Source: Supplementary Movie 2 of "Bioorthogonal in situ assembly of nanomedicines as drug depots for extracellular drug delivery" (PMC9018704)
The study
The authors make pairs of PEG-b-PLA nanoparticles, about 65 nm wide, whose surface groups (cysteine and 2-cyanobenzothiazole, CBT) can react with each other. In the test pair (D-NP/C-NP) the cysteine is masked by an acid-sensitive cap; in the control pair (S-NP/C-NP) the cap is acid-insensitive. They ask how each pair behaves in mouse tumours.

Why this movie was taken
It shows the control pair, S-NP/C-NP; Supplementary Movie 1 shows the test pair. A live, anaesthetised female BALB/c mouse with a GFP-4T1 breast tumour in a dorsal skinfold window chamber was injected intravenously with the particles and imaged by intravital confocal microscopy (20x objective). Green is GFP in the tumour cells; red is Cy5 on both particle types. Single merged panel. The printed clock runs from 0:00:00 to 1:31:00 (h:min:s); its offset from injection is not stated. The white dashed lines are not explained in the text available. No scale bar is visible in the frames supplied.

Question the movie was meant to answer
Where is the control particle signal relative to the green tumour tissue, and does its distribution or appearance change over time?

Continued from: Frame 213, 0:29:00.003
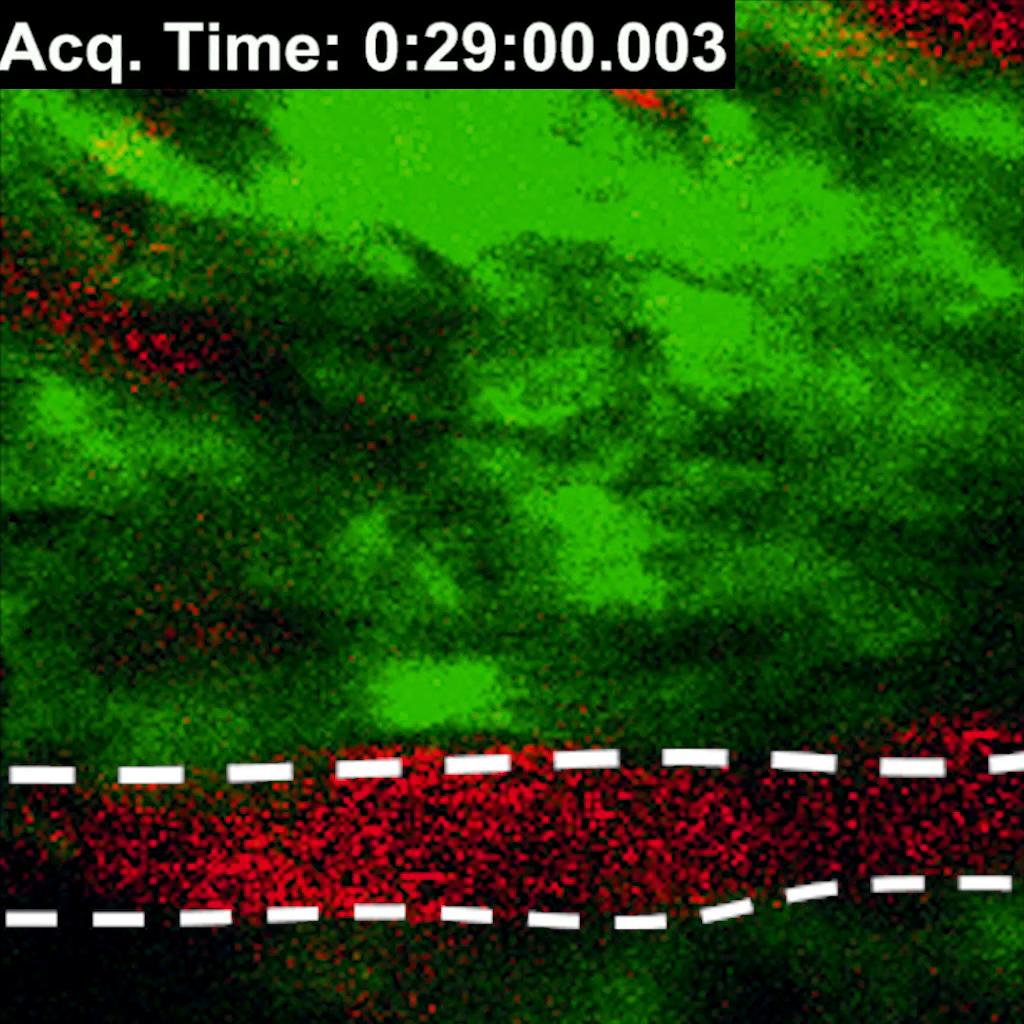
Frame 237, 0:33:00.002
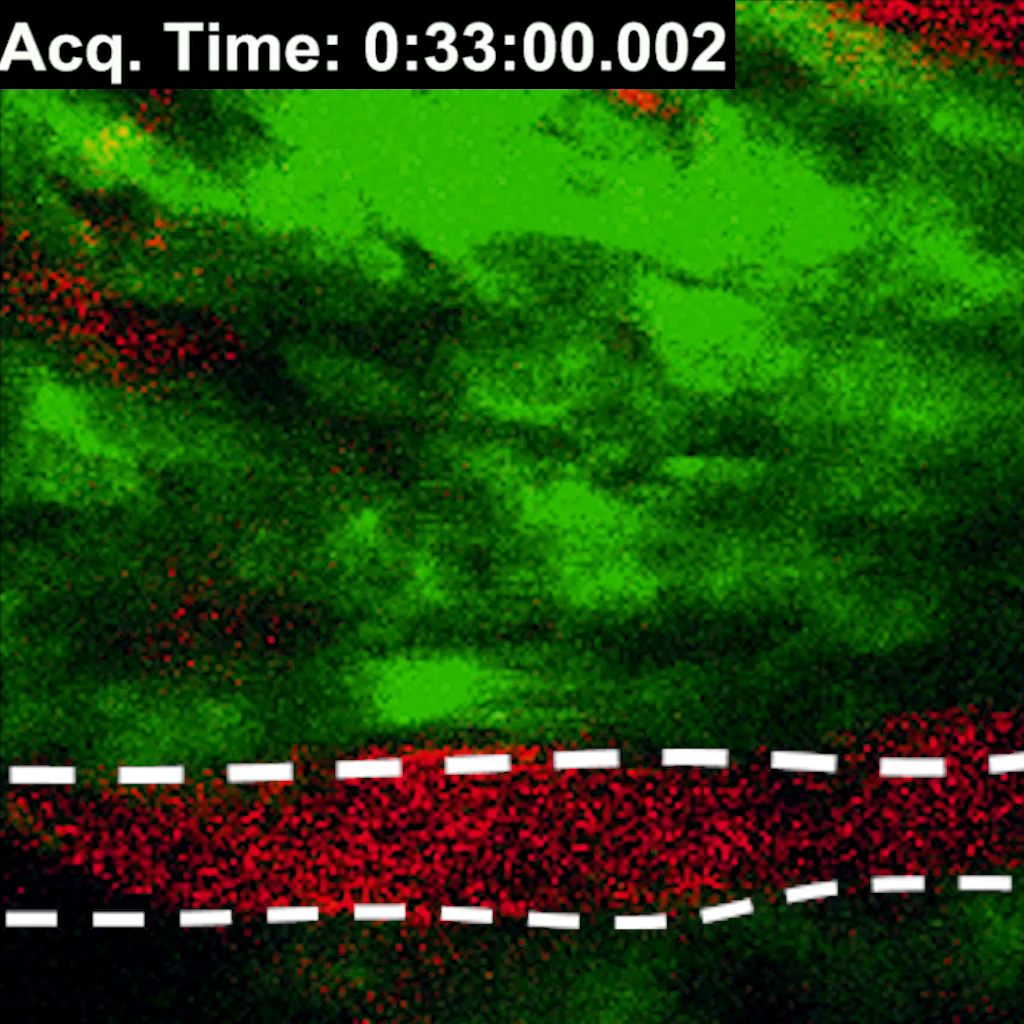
The vessel still holds most of the particles. Cy5 dips around 30 minutes in the channel, the tumour-side fringe, the dim GFP pocket and the outer-border tissue together, then recovers in all of them by about 32. Spaces this different are unlikely to lose and regain particles together, so the dip is probably a brief change in focus or light reaching the detector. After it, Cy5 extends farther toward both ends of the channel. The signal also broadens past the tumour-side dashes at the formerly dimmer end, as a blunt, dense band continuous with the channel, with no fading gradient among the neighbouring GFP cells. That fits a vessel wall shifting or coming into focus better than wide leakage.

The tissue is moving too: the GFP-rich cells beside the vessel shift, and their edge breaks into fine parallel lines from about 30 minutes. Such combing arises when tissue moves during a scan, probably with breathing or pulse, so it does not mean the cells changed shape.

Over the whole interval Cy5 in the dim GFP pocket ends slightly higher, while across the outer border it is little changed. Compact Cy5 patches deeper in remain alongside GFP, still consistent with trapped or engulfed particles.

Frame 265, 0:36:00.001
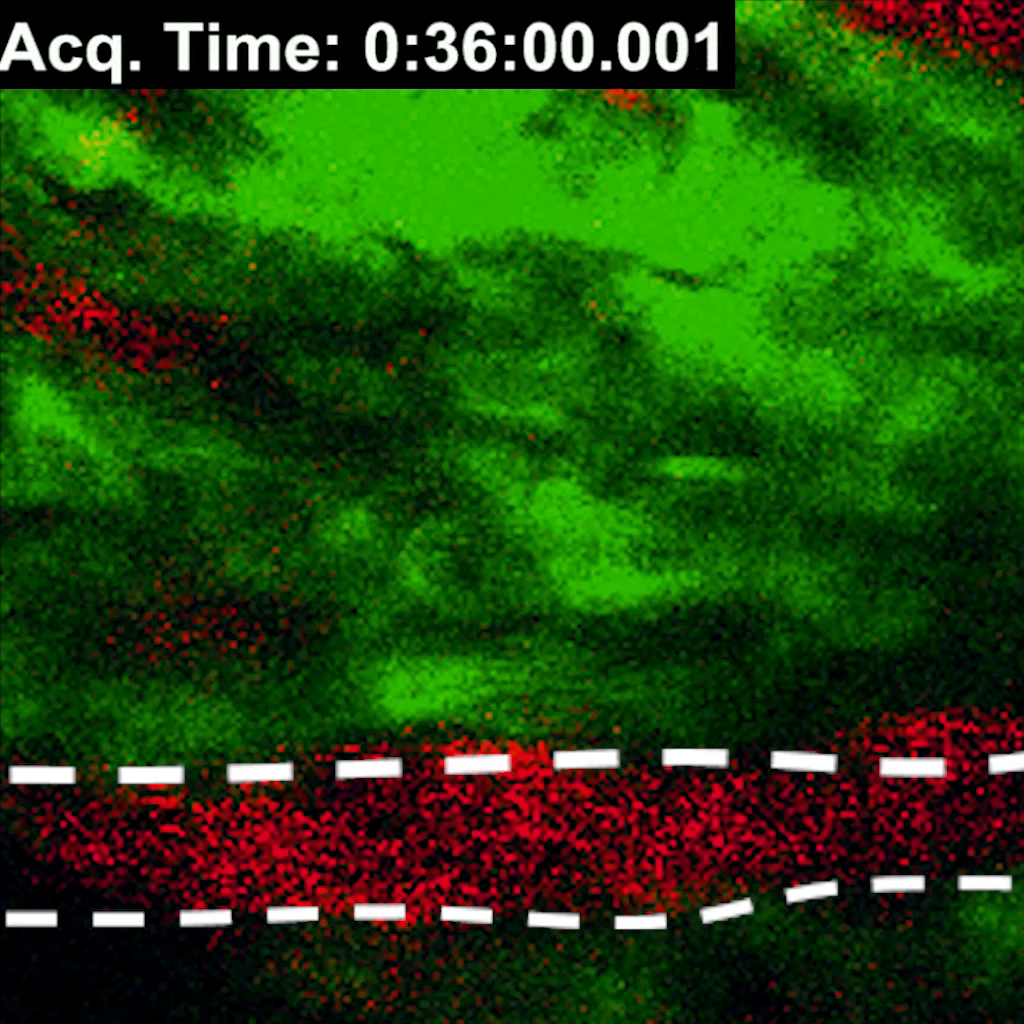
The vessel still holds most of the particles, and the bordering tumour gains no spreading Cy5 signal. Around 34 to 35 minutes a narrow Cy5 band thickens just past the tumour-side dashes, beside a bright GFP cell cluster. By 36 it has thinned only partly and stays clearly stronger than at 33, while that cluster dims. A wall moving in and out of the focal plane would explain the partial reversal, but the net gain also leaves room for particles held at the wall or in perivascular cells. In other 4T1 tumours, PLGA particles form clusters just outside vessels within 20 to 30 minutes of injection (PMC10674452). The band overlaps weak GFP, probably because the optical section includes both vessel edge and tumour cells. The few specks just beyond it are too sparse to show wider leakage.

Short streaks inside the channel vanish during the 34th minute, as expected for passing blood-borne objects. The combing at the GFP edge fades too, so tissue motion within each scan eased. At 36 the deeper gap's Cy5 looks more compact as its surrounding tissue slides. The dim GFP pocket gains slightly more Cy5.

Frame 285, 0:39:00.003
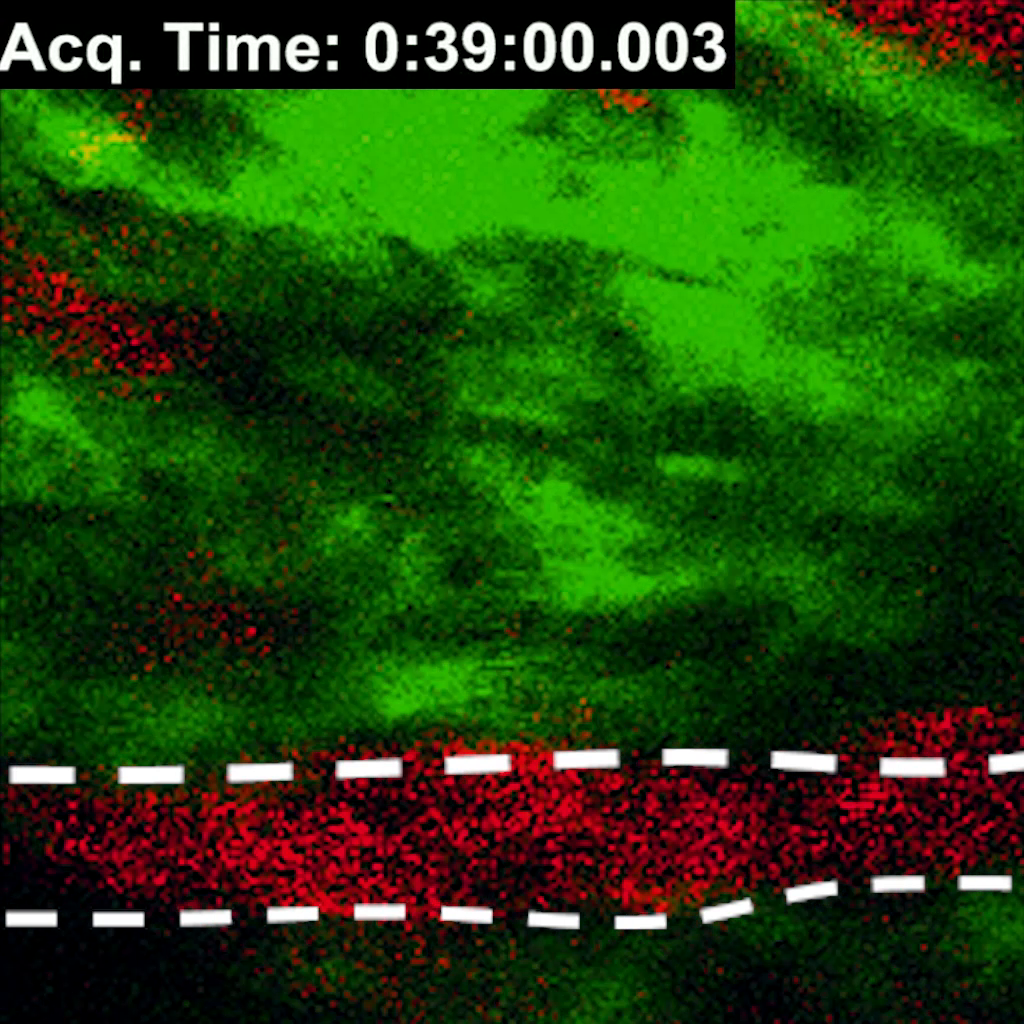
The vessel still holds most of the particles, and the tumour beside it shows no broad Cy5 gain. Cy5 past the middle of the tumour-side dashes becomes broader again by 39 minutes without becoming denser, while the nearby GFP cells shift slightly and regain fine combing along their edges. This back-and-forth is compatible with a vessel wall moving with the tissue, but also with a small amount of material held beside the wall and seen at changing focus.

Just beyond the band, a few scattered specks give way to a small, tighter cluster overlapping weak GFP. It could be a little leaked material held at the wall or in a perivascular cell, but it appears as the tissue shifts, so a change in focal plane is at least as likely. One end of the channel becomes clearly brighter, and new short streaks near one end fit passing blood-borne objects, though tissue motion during the scan could contribute. The deeper gap's Cy5 becomes less compact without clearly growing.

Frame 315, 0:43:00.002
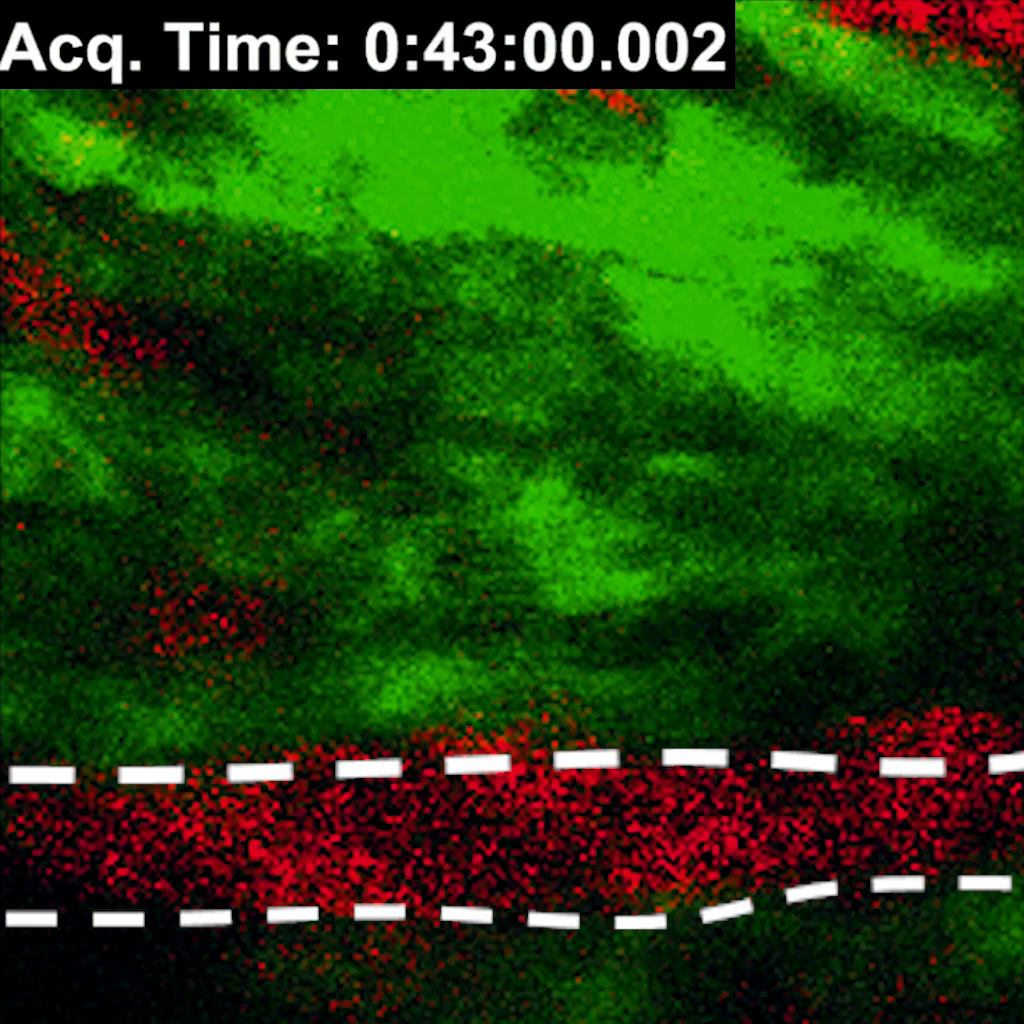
The vessel still holds most of the particles, while a brief Cy5 rise in the deeper gap shows how local these changes can be. One end of that gap brightens sharply at 40 minutes, then dims during the 41st minute. The main vessel shows no matching rise and fall, so this was not a general change in blood particles. A brightly labelled object or plug of blood passing through, or that vessel moving briefly into focus, would explain it better.

Along the tumour side, the Cy5 band past the dashes persists and grows by about a fifth in area, still as a narrow rim. The small cluster beyond it loosens into a few specks over weak GFP, with no gradient reaching deeper, so lasting uptake at that spot looks less likely.

At 43 minutes, Cy5 in the dim GFP pocket forms a clearer, rounded patch, about one and a half times as strong as at 39, and the far tumour edge brightens. The patch has stayed in one place while the GFP cells around it slid past, so it is not simply carried with them. A small vessel coming into focus, phagocyte uptake or a local pool of leaked particles would fit.

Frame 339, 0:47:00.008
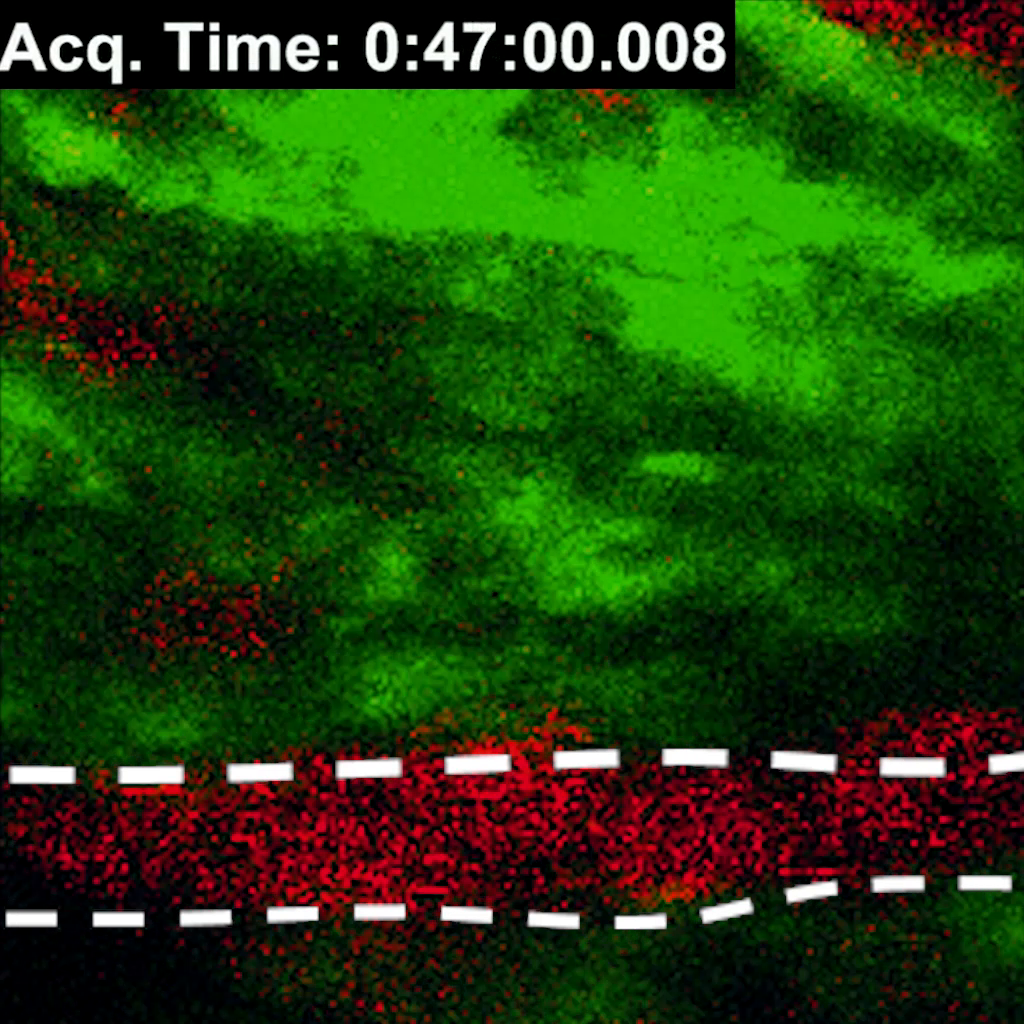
The vessel still holds most of the particles, and the rounded Cy5 patch in the dim GFP pocket fluctuates without being lost. It loosens and dims by about a quarter during the 45th minute, just as nearby GFP cells shift and a dark round gap opens among them; by 47 minutes that gap has closed and the patch is back to its earlier strength. Such a quick fall and return probably reflects focus. It does not rule out accumulation, because the patch has risen well above its level before 40 minutes and even the dip only returns to that level. Because the pocket is GFP-poor and its Cy5 is grainy, like the main channel's, it may be a small vessel cut across; a local pool of leaked particles or a phagocyte also fits.

At 47 minutes Cy5 also becomes more even along the main channel, with short streaks near its outer border that fit passing blood-borne objects. The narrow band past the tumour-side dashes broadens slightly around its middle, still without a gradient into the GFP cells. The far tumour edge dims meanwhile, arguing against a general rise in blood particles.

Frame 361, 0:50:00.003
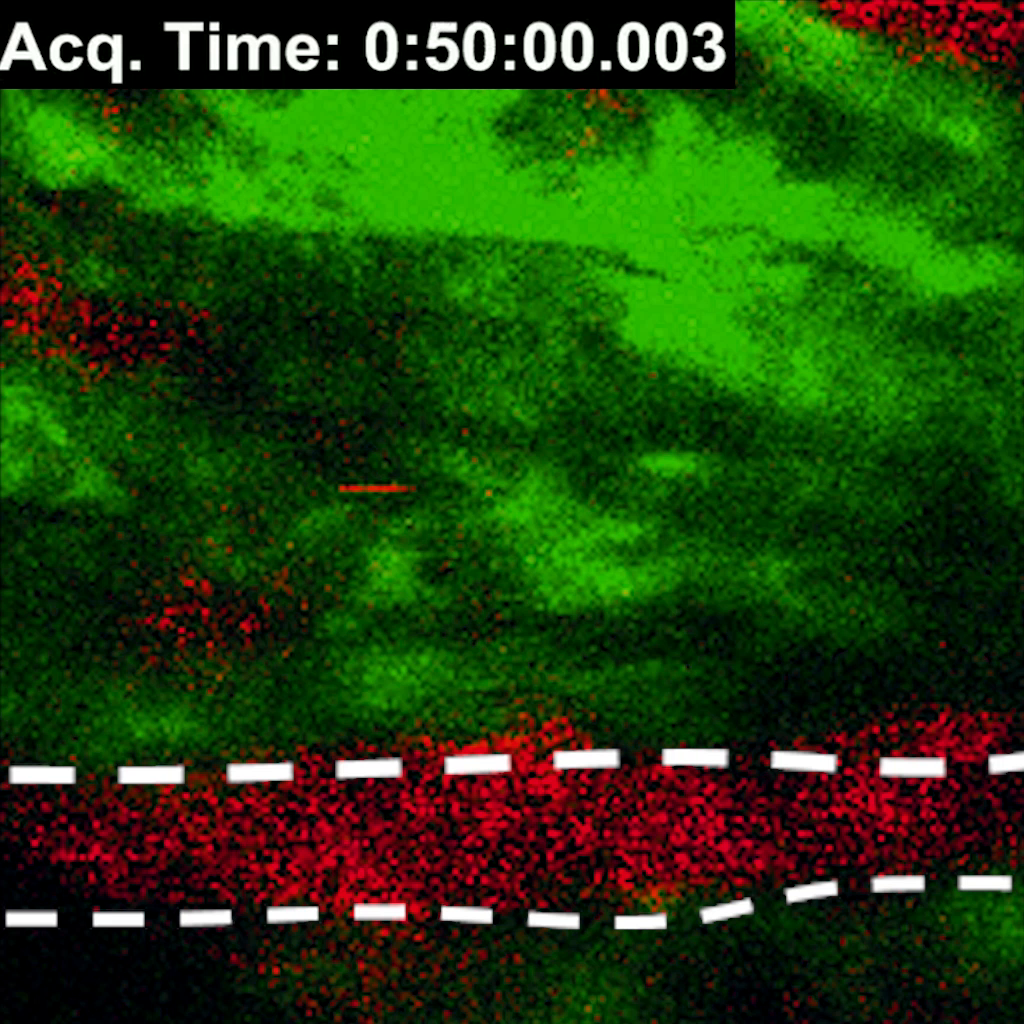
The vessel still holds most of the particles, and its Cy5 becomes only slightly denser and more even between 47 and 50 minutes. The deeper gap and the far tumour edge gain a little as well. These gains are small enough for focus, a modest rise in blood particles or noise to explain, and with one new view of the tissue in this interval their speed is unknown. The band past the middle of the tumour-side dashes thickens but stays continuous with the vessel, and no gradient reaches the GFP cells. Across the outer border, Cy5 specks increase by about a quarter.

The rounded patch in the dim GFP pocket persists, slightly looser and no stronger over these few minutes.

A bright streak appears by 49 minutes in dim GFP tissue, away from any clearly Cy5-filled space. It could be a labelled object in an unresolved capillary, or a detector spike. Earlier notes therefore leaned too heavily on streaks as evidence of vessels, especially as this one has the same orientation as those in the channel, probably set by the scan.

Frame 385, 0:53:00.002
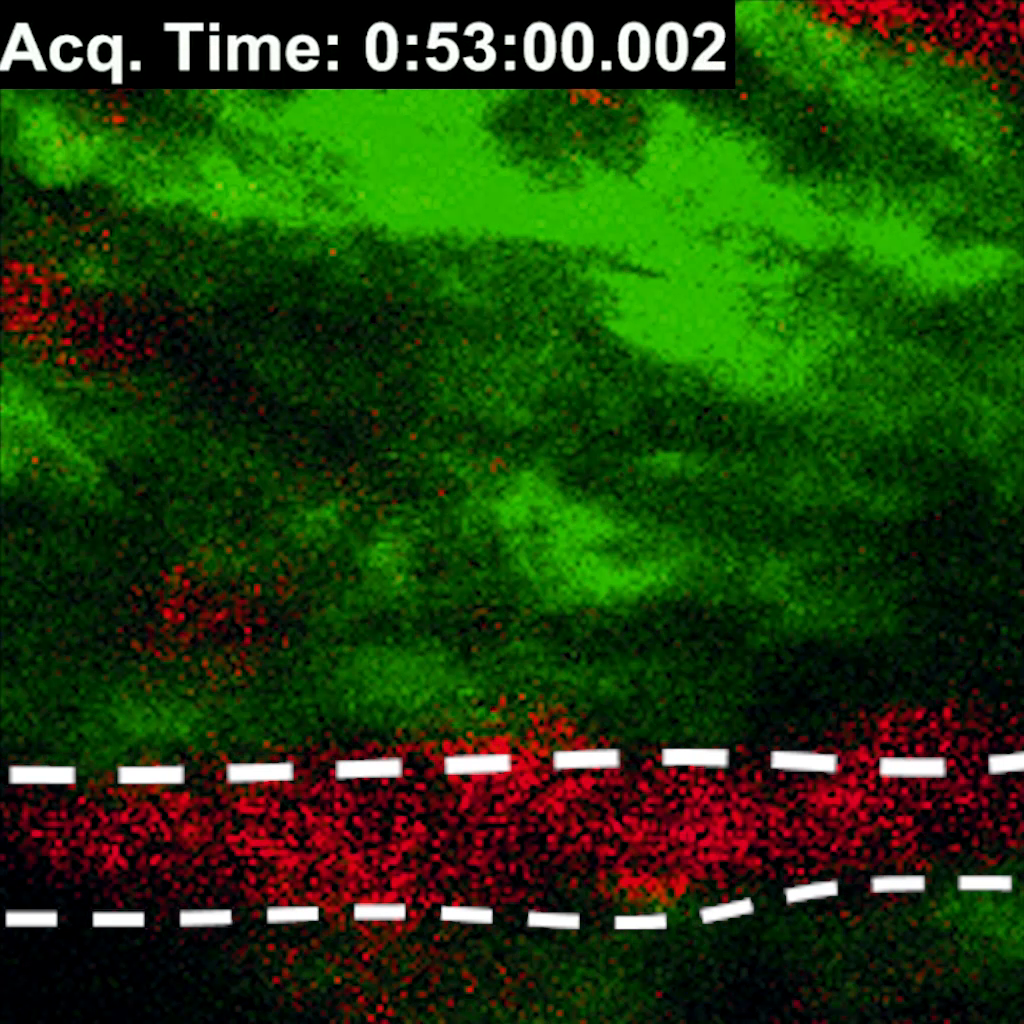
The vessel still holds most of the particles, and the GFP-rich tumour beside it shows no sustained gain. In the channel, Cy5 turns patchier rather than denser, and the deeper gap's Cy5 draws back as its tissue slides toward the edge of the view, so blood particles show no general rise. The bordering GFP cells shift and one bright cell profile fades over the same minutes, which again suggests tissue moving through focus.

The Cy5 band past the tumour-side dashes persists with a loose, speckled edge but reaches no farther among the GFP cells. At the opposite border, a compact Cy5 patch just inside the dashes strengthens where it overlaps weak GFP. It could be particles held at the wall or in a perivascular cell, or vessel and tumour cell sharing one optical section; persistence would favour retention.

The bright streak in the dim tissue disappears during the 50th minute, so it was not a lasting deposit. The rounded patch in the pocket becomes slightly stronger and the outer-border specks stay frequent. That is compatible with slow local accumulation, though the gain here is no larger than the fluctuations between views.

